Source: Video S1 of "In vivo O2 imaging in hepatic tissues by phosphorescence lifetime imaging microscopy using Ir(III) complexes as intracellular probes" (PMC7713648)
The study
The authors inject small red-phosphorescent iridium complexes, Ir-1 or Ir-2, into mice and use their oxygen-sensitive phosphorescence lifetime to map oxygen in tissues, including the liver lobule.

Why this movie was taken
It accompanies the lifetime images of the liver, to help identify vessels. It shows the exposed liver of anaesthetised mice (male Balb/c, 6-8 weeks, in the paper's in vivo methods), around a central vein. Greyscale, five panels. A, B and C are emission videos (excitation 450-500 nm, emission 515-565 nm, below the probes' red emission peaks) of a mouse given Ir-1 (A), Ir-2 (B) or no probe (C). D and E are phosphorescence intensity images (excitation 400-440 nm, emission above 590 nm) of the same areas as A and B respectively. A-C carry clocks, apparently minutes:seconds, running from 0 to about 4.9 s; D and E have none. Scale bar (in A) 100 µm.

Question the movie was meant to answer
How does blood move through the vessels around the central vein, and in which direction?

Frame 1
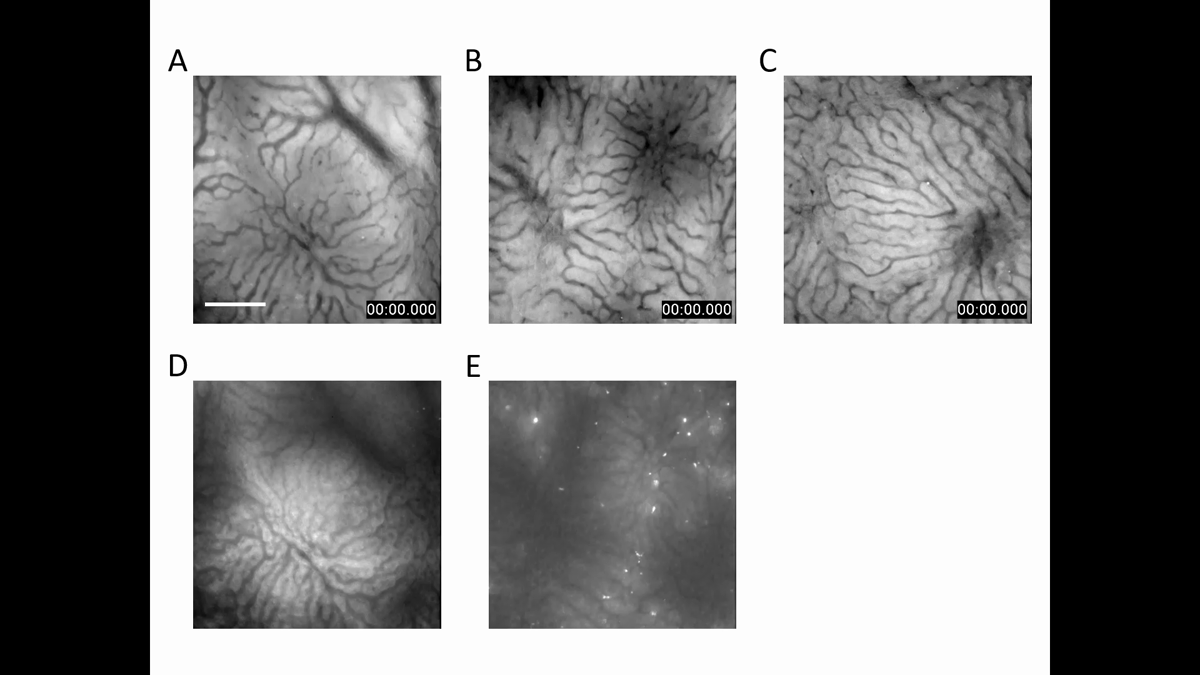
Liver lobules lie at the surface here: plates of hepatocytes separated by sinusoids, the leaky capillaries that normally carry mixed portal and arterial blood inward to a central vein. Hepatocytes consume oxygen along that path, so pericentral cells are usually the most hypoxic, and the flow in A-C is meant to show which vessels feed and which drain.

Hepatocytes glow in A-C, probably through flavin autofluorescence, since the probe-free liver in C looks much the same; blood stays dark because haemoglobin absorbs the light. Sinusoids form a branching, interconnected network converging on a trunk below the middle of A, on the dark hub at the upper right of B, and on the one at the lower right of C, each the likely central vein. The wide vessel at the top of A and the trunk at the left of B are candidate portal venules.

In D, Ir-1 phosphoresces from the hepatocyte plates, brightest around the central trunk and dim near the wide vessel. Less oxygen quenching would explain this, but so could uneven uptake or blood absorption. Ir-2 in E is fainter, with scattered bright spots of unknown identity. The vessels look open and blood-filled, but one still frame cannot reveal flow or its direction.

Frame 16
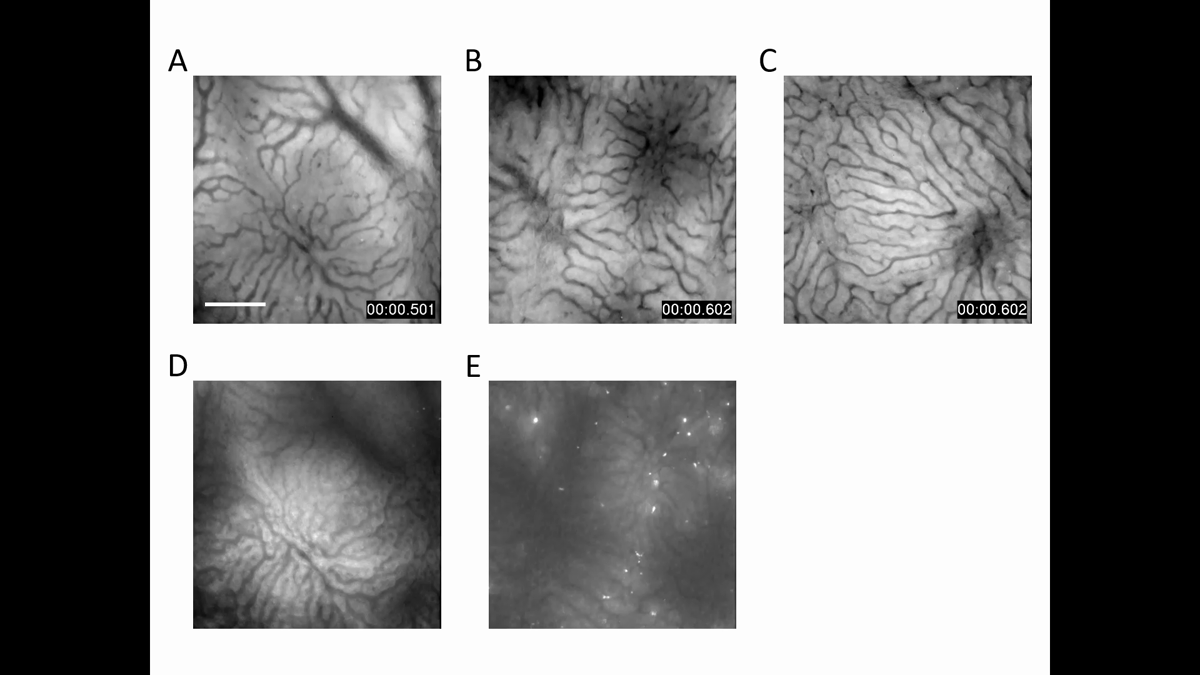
Blood is already moving through the sinusoids. In the probe-free liver, faint dark and pale bands, probably stretches richer or poorer in red cells, slide along most radial channels toward the hub at about 100-150 µm/s. In the Ir-2 liver, similar bands leave the left trunk, and those in sinusoids beside the dark hub approach it, at about half that speed. That makes these hubs the outlets and the Ir-2 trunk a likely portal inlet. For comparison, red cells in rat sinusoids average about 390 µm/s (PMC1550823). In the Ir-1 liver no consistent direction shows yet, partly because the tissue slips by up to about 4 µm near 0.3-0.4 s.

No sinusoid closes. The probe-free hub softens at the start and again near 0.4-0.5 s, then looks smaller and crisper as the sinusoids around it sharpen. Breathing or the heartbeat probably moved the tissue through focus, so this is not the vein emptying. D and E are stills and add nothing about flow.

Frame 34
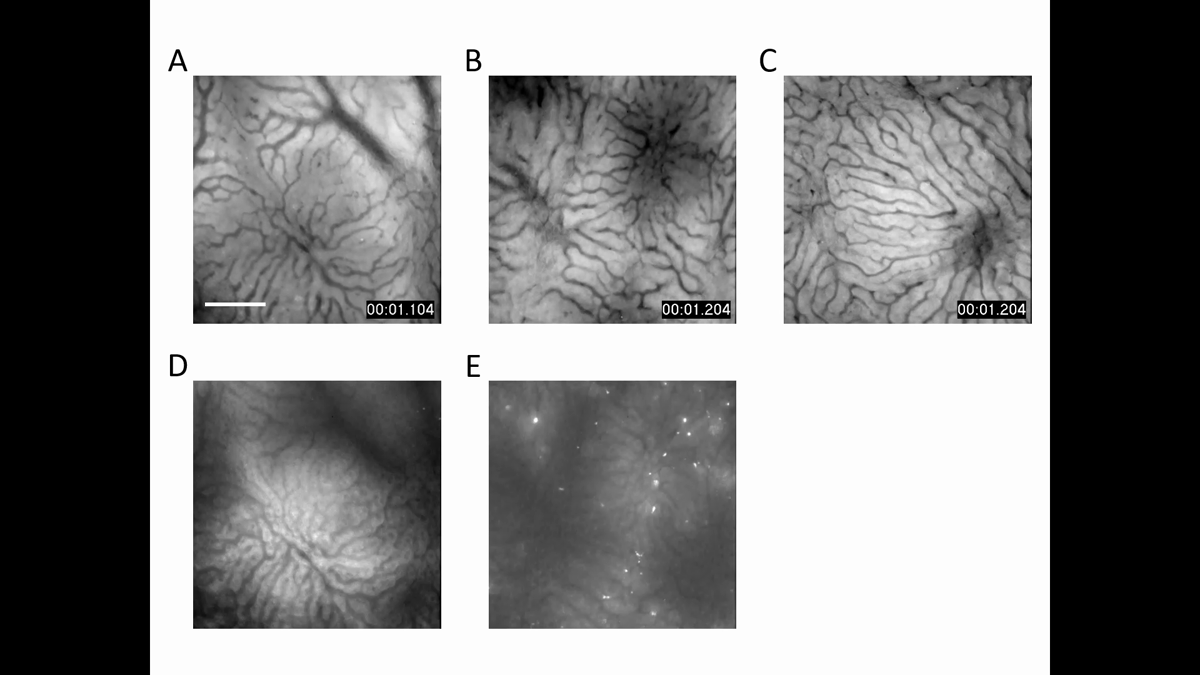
Blood keeps draining inward through another 0.6 s. Bands in the probe-free sinusoids run toward the hub at about 130 µm/s, and those in the Ir-2 liver run from the left trunk side toward the dark hub at about 70 µm/s. The long, nearly parallel probe-free channels fit this, because sinusoids in other livers straighten as they approach the central vein.

Flow is uneven between channels. In the Ir-2 liver, the sinusoid that arches into the dark hub is pale along part of its upstream limb and holds a single dark bead that creeps forward at only about 10 µm/s, so few red cells are passing there. A plasma-filled stretch or a leukocyte holding up traffic would fit.

Tissue movement recurs. The Ir-2 plates and trunk sharpen again near 0.8 and 1.2 s, a bright speck among the probe-free channels flashes near 0.9 s as that hub softens, and the Ir-1 liver blurs briefly near 1.1 s. Vessels and plates change together, so focus is the likely cause.

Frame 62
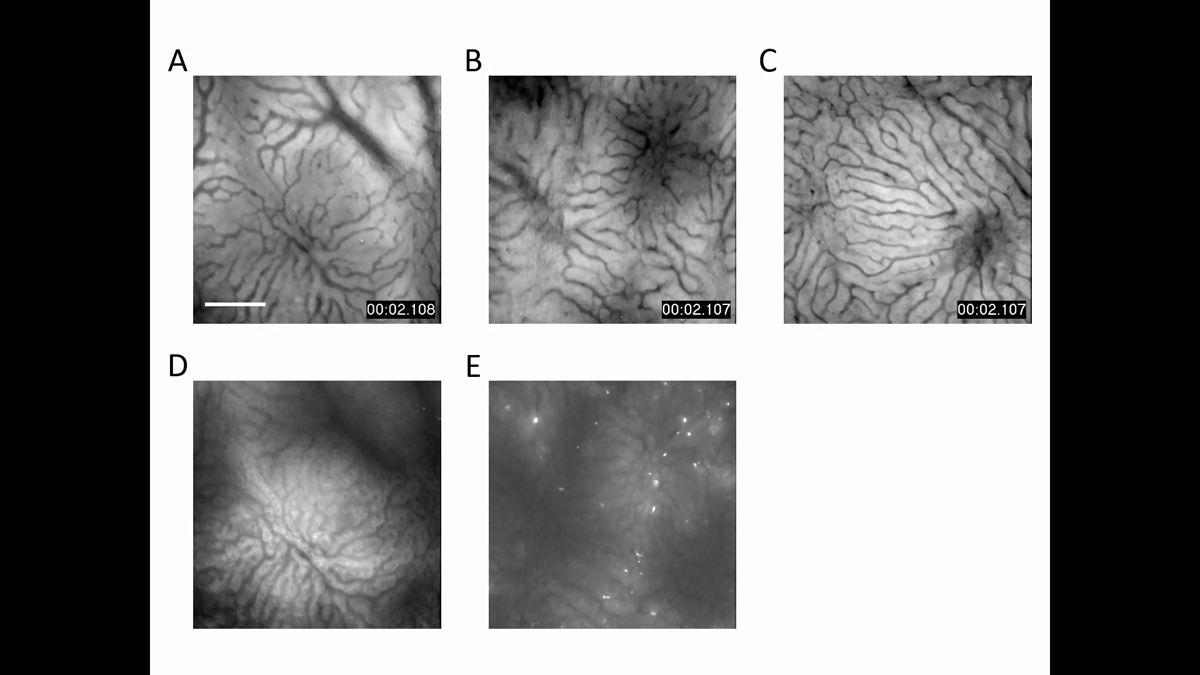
Blood goes on flowing inward, and direction now also emerges in the Ir-1 liver: bands in the sinusoids between the wide vessel and the central trunk move toward the trunk, at roughly 30-40 µm/s. The wide vessel is therefore a likely portal venule. Probe-free bands still run to the hub, several times faster.

In the Ir-2 liver, the upstream limb of the sinusoid arching into the dark hub remains pale. Its dark bead has crept only about 20 µm in two seconds, and the limb is at its faintest by 1.5-2.1 s, so this one channel is poorly supplied with red cells while its neighbours are not.

The Ir-2 left trunk and its plates soften near 1.5-1.6 s, recover by 1.7 s, and soften again at 2.0-2.1 s. A constricting portal venule should narrow with crisp edges; here the plates blur too, on a repeating cycle, so the tissue is probably moving through focus. The probe-free speck and soft hub return at 1.4 and 1.8 s, and the Ir-1 liver shifts near 1.9 s.

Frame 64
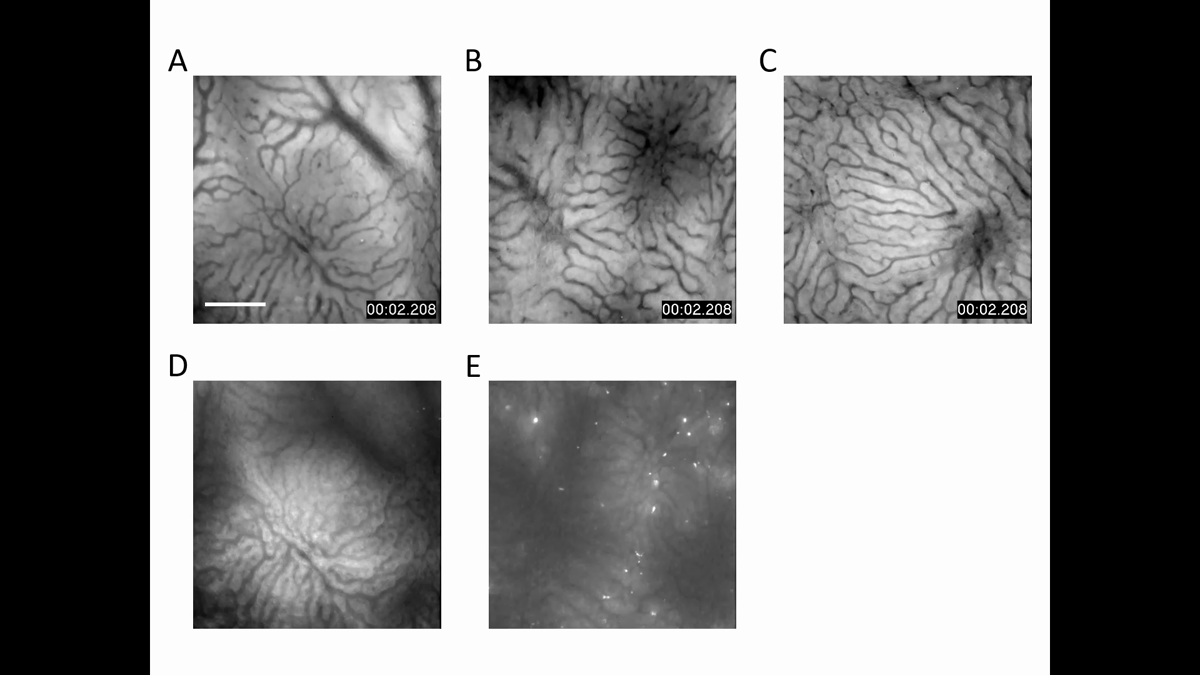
The Ir-2 liver sharpens again: within 0.1 s the left trunk, its neighbouring sinusoids and the hepatocyte plates all regain dark, crisp edges. This is the fifth such sharpening, after those near 0.3, 0.8, 1.2 and 1.7 s, so it belongs to a rhythm of about 0.47 s. Vascular smooth muscle usually takes seconds to constrict and relax, and plates would not blur with it, so tissue moving through focus remains the best reading. Breathing at nearly 130 per minute could drive it. A heartbeat near 470 per minute, in the range reported for isoflurane-anaesthetised mice (PMC4858227), would look the same when sampled ten times a second.

The trunk therefore probably stays open throughout, which fits its role as an inlet feeding the sinusoids around it. The Ir-1 and probe-free vessels keep their calibre and layout. One 0.1 s step is too short to judge flow afresh, but nothing suggests that the inward movement has stopped.

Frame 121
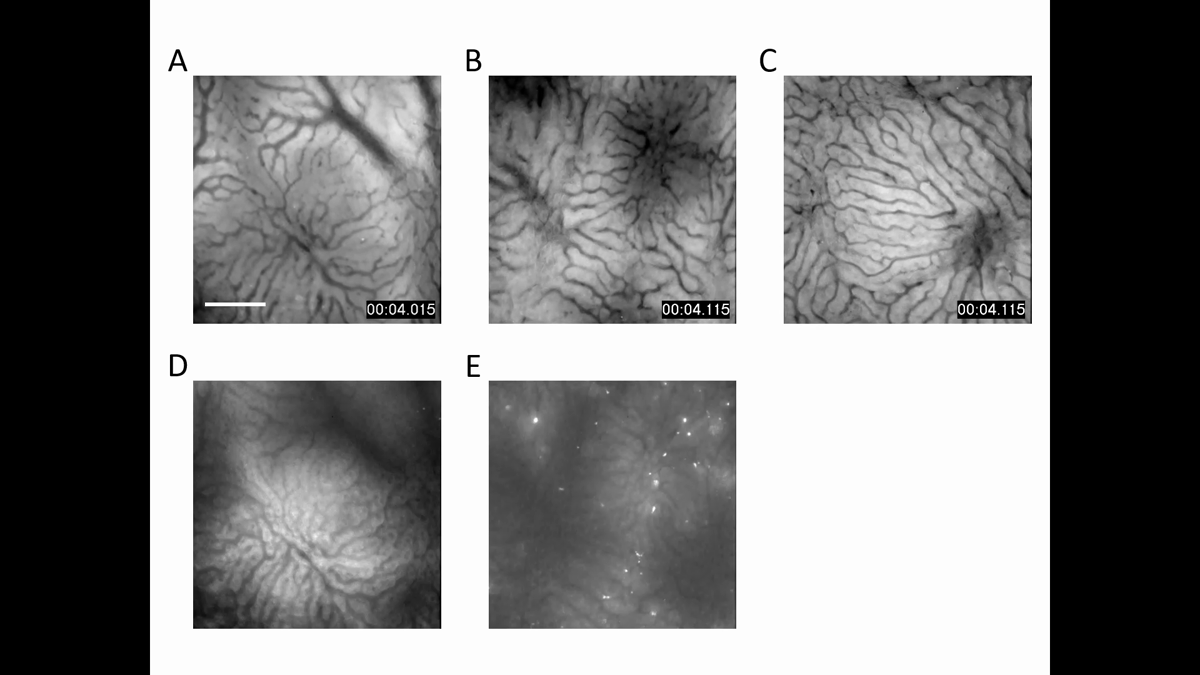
The lobules drain inward for nearly two more seconds, and two short pale stretches reveal it most clearly. In the probe-free liver, one enters a radial sinusoid at its outer end near 3.0 s with a dark column of red cells behind it. It slows at about 3.4-3.8 s, then speeds up, covering some 70 µm toward the hub by 4.1 s. In the Ir-2 liver, red cells at last fill the arching sinusoid by about 2.5 s, and the pale stretch ahead of them runs down into the dark hub by about 3.8 s, near 50 µm/s. A plasma gap led by a leukocyte squeezing through would fit both, although no cell can be identified.

Bands in the Ir-1 sinusoids still move from the wide vessel's side to the central trunk. A faint pattern in the wide vessel drifts toward its branched end, but venular blood may outrun this sampling, so its branches are the better evidence.

The Ir-2 and probe-free livers keep blurring about every 0.47 s. The Ir-1 liver is disturbed near 2.6 and 3.5 s, at intervals of about 0.8 s, which suits breathing.

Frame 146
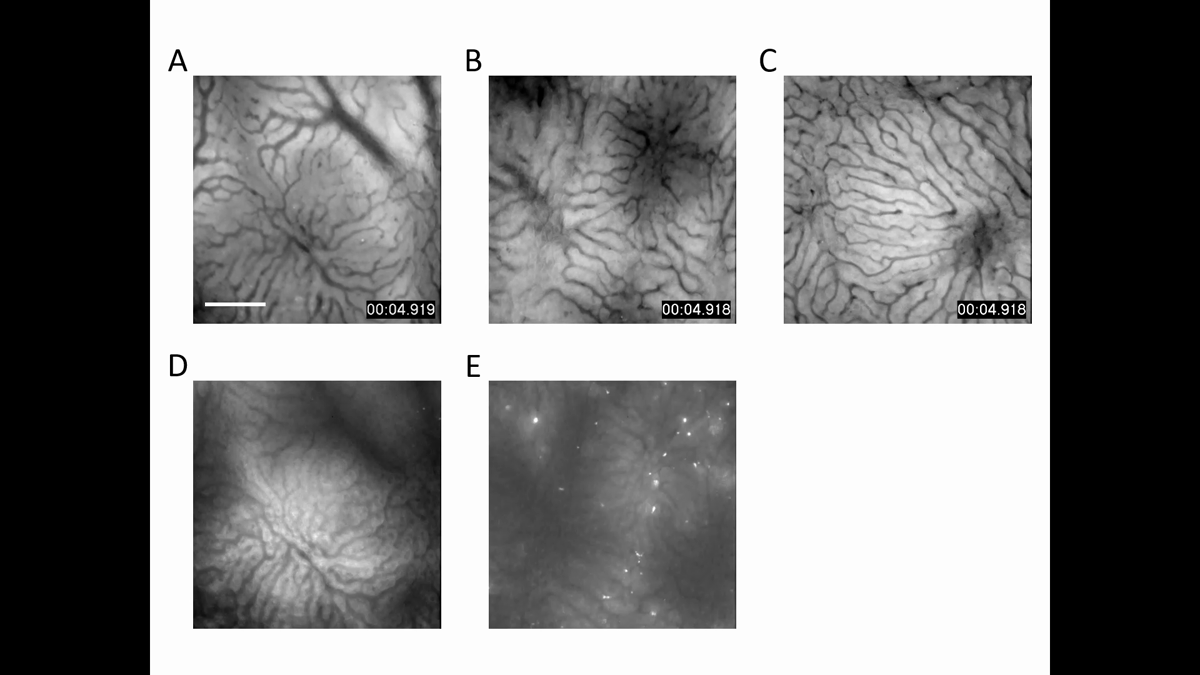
Red cells in one probe-free sinusoid visibly advance on the hub. The dark column behind the pale stretch bulges into a bead by about 4.5 s and moves another 30 µm or so by 4.9 s, near 75 µm/s, with the pale stretch always on its hub side. Neighbouring sinusoids hold their positions, so tissue motion cannot explain it. Packed red cells piling up behind a leukocyte or a plasma gap would fit, and single sinusoids are known to flow intermittently in other livers.

Bands elsewhere in this liver still run inward at about 125 µm/s. Those in the Ir-2 liver still leave the left trunk and approach the dark hub where they lie beside it, and those in the Ir-1 liver move toward the central trunk. The arching Ir-2 sinusoid remains filled.

The Ir-2 trunk and plates soften again near 4.4 and 4.9 s, the probe-free speck flashes at 4.2 and 4.7 s, and the Ir-1 liver is disturbed near 4.4 s. All continue the earlier rhythms of tissue movement.

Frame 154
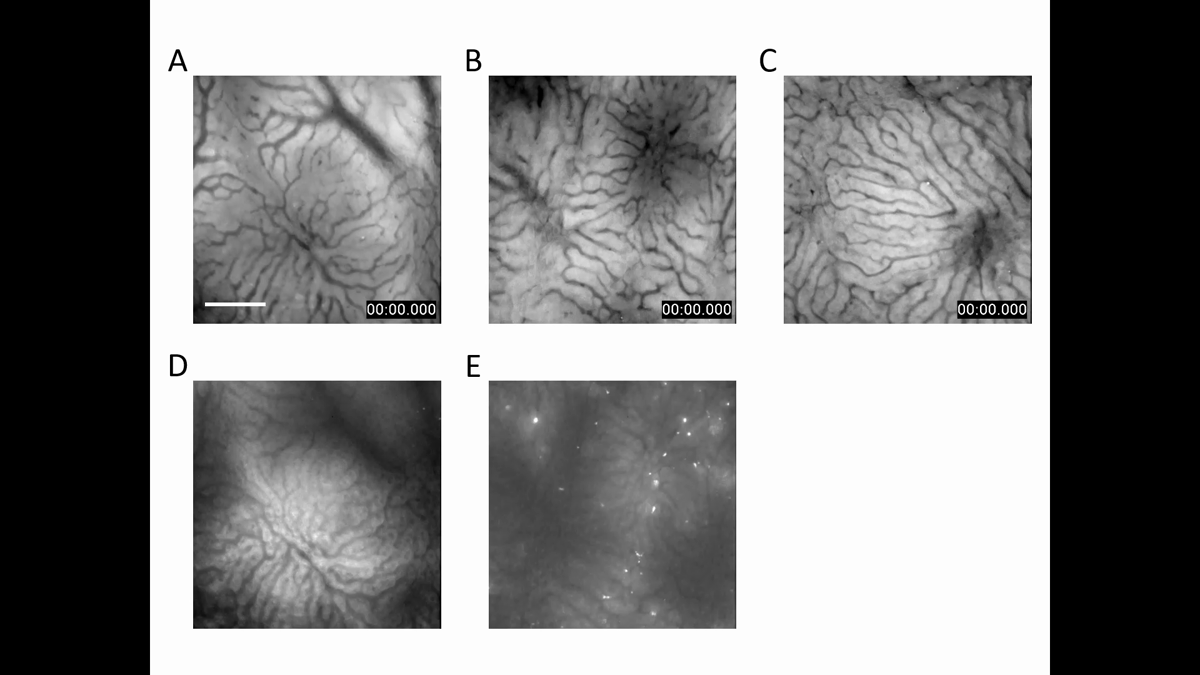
The clocks return from about 4.9 s to zero, so the recording is replaying: the sudden change is not the circulation reversing or recovering. The restart does allow a direct start-to-end comparison. The sinusoids connect the same regions at similar calibre in all three livers, so five seconds of inward flow brought no general closure or rerouting.

The supply of red cells to single channels does differ. In the Ir-2 liver, the sinusoid arching into the dark hub is filled at the end but pale upstream, with one isolated bead, at the start. In the probe-free liver, the radial sinusoid that ends with a dark bead and a pale stretch is evenly filled at the start. Both reflect passing blood.

The Ir-2 left trunk and neighbouring plates are crisper at the start, which fits the recurrent focus change. The Ir-1 liver lies up to about 4 µm from its final position, so tissue has shifted there too. The bright speck in the probe-free liver is the one that flashes in a fixed place with the blurring, so it is not a passing leukocyte.

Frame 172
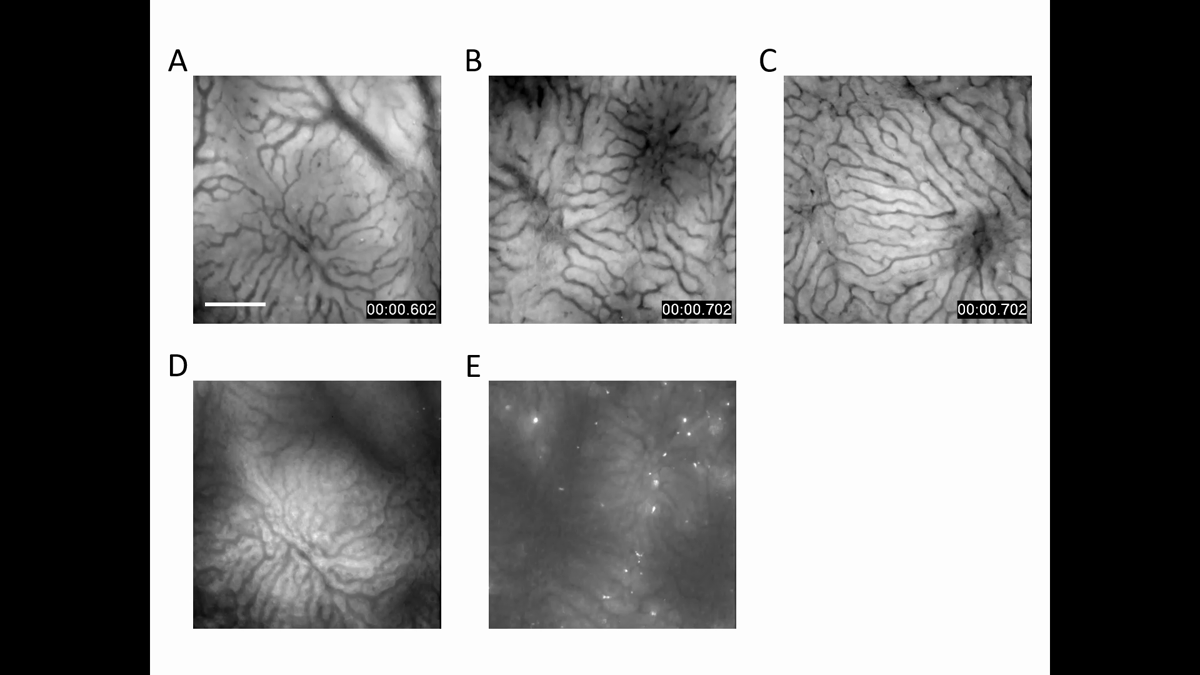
This replay of the opening 0.6-0.7 s shows the same inward flow again and is not independent evidence of it. Bands in the probe-free sinusoids slide toward the hub and those in the Ir-2 liver leave the left trunk, while all channels keep their calibre. The arching Ir-2 sinusoid again shows its pale upstream limb and isolated dark bead, a channel receiving few red cells at this moment.

The Ir-1 liver shifts slightly at 0.3-0.4 s, with plates and vessels moving together.

The probe-free liver ends the interval with sharper radial sinusoids and a more compact hub. Its bright speck flashes at the start and again near 0.4-0.5 s, each time as the hub and plates soften. A leukocyte carried downstream would not return to the same point, so a fixed bright structure, perhaps on the capsule, is more likely, seen as the tissue moves through focus.

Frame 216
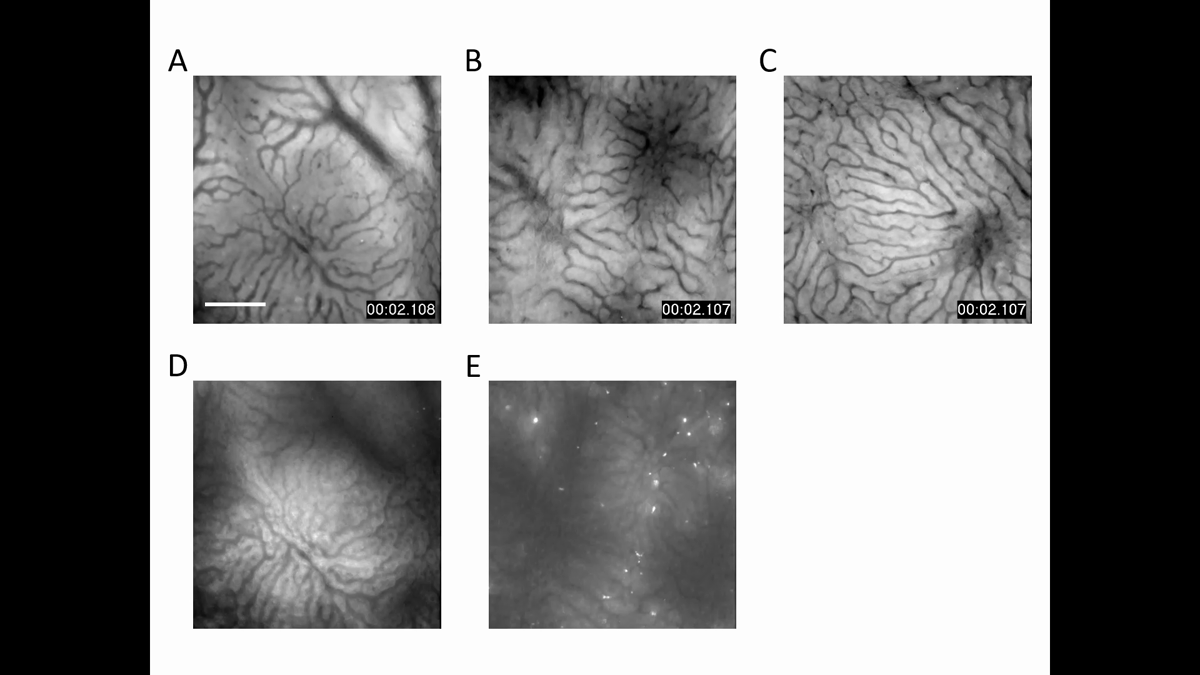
The second showing of 0.6-2.1 s repeats the inward drainage and does not test it independently. Red-cell bands run to the probe-free hub, from the left trunk toward the dark hub in the Ir-2 liver, and, more slowly, toward the central trunk in the Ir-1 liver. The upstream limb of the arching Ir-2 sinusoid grows paler while its bead creeps forward, as before.

The bright speck among the probe-free channels flashes near 0.9, 1.4 and 1.8 s in one place and fades between. That liver's hub broadens with each flash and is compact in between. A fixed structure and a hub that change together suit tissue motion far better than a travelling leukocyte or a filling vein. The spacing of a little under half a second matches the rhythm at which the Ir-2 left trunk and its plates blur and recover.

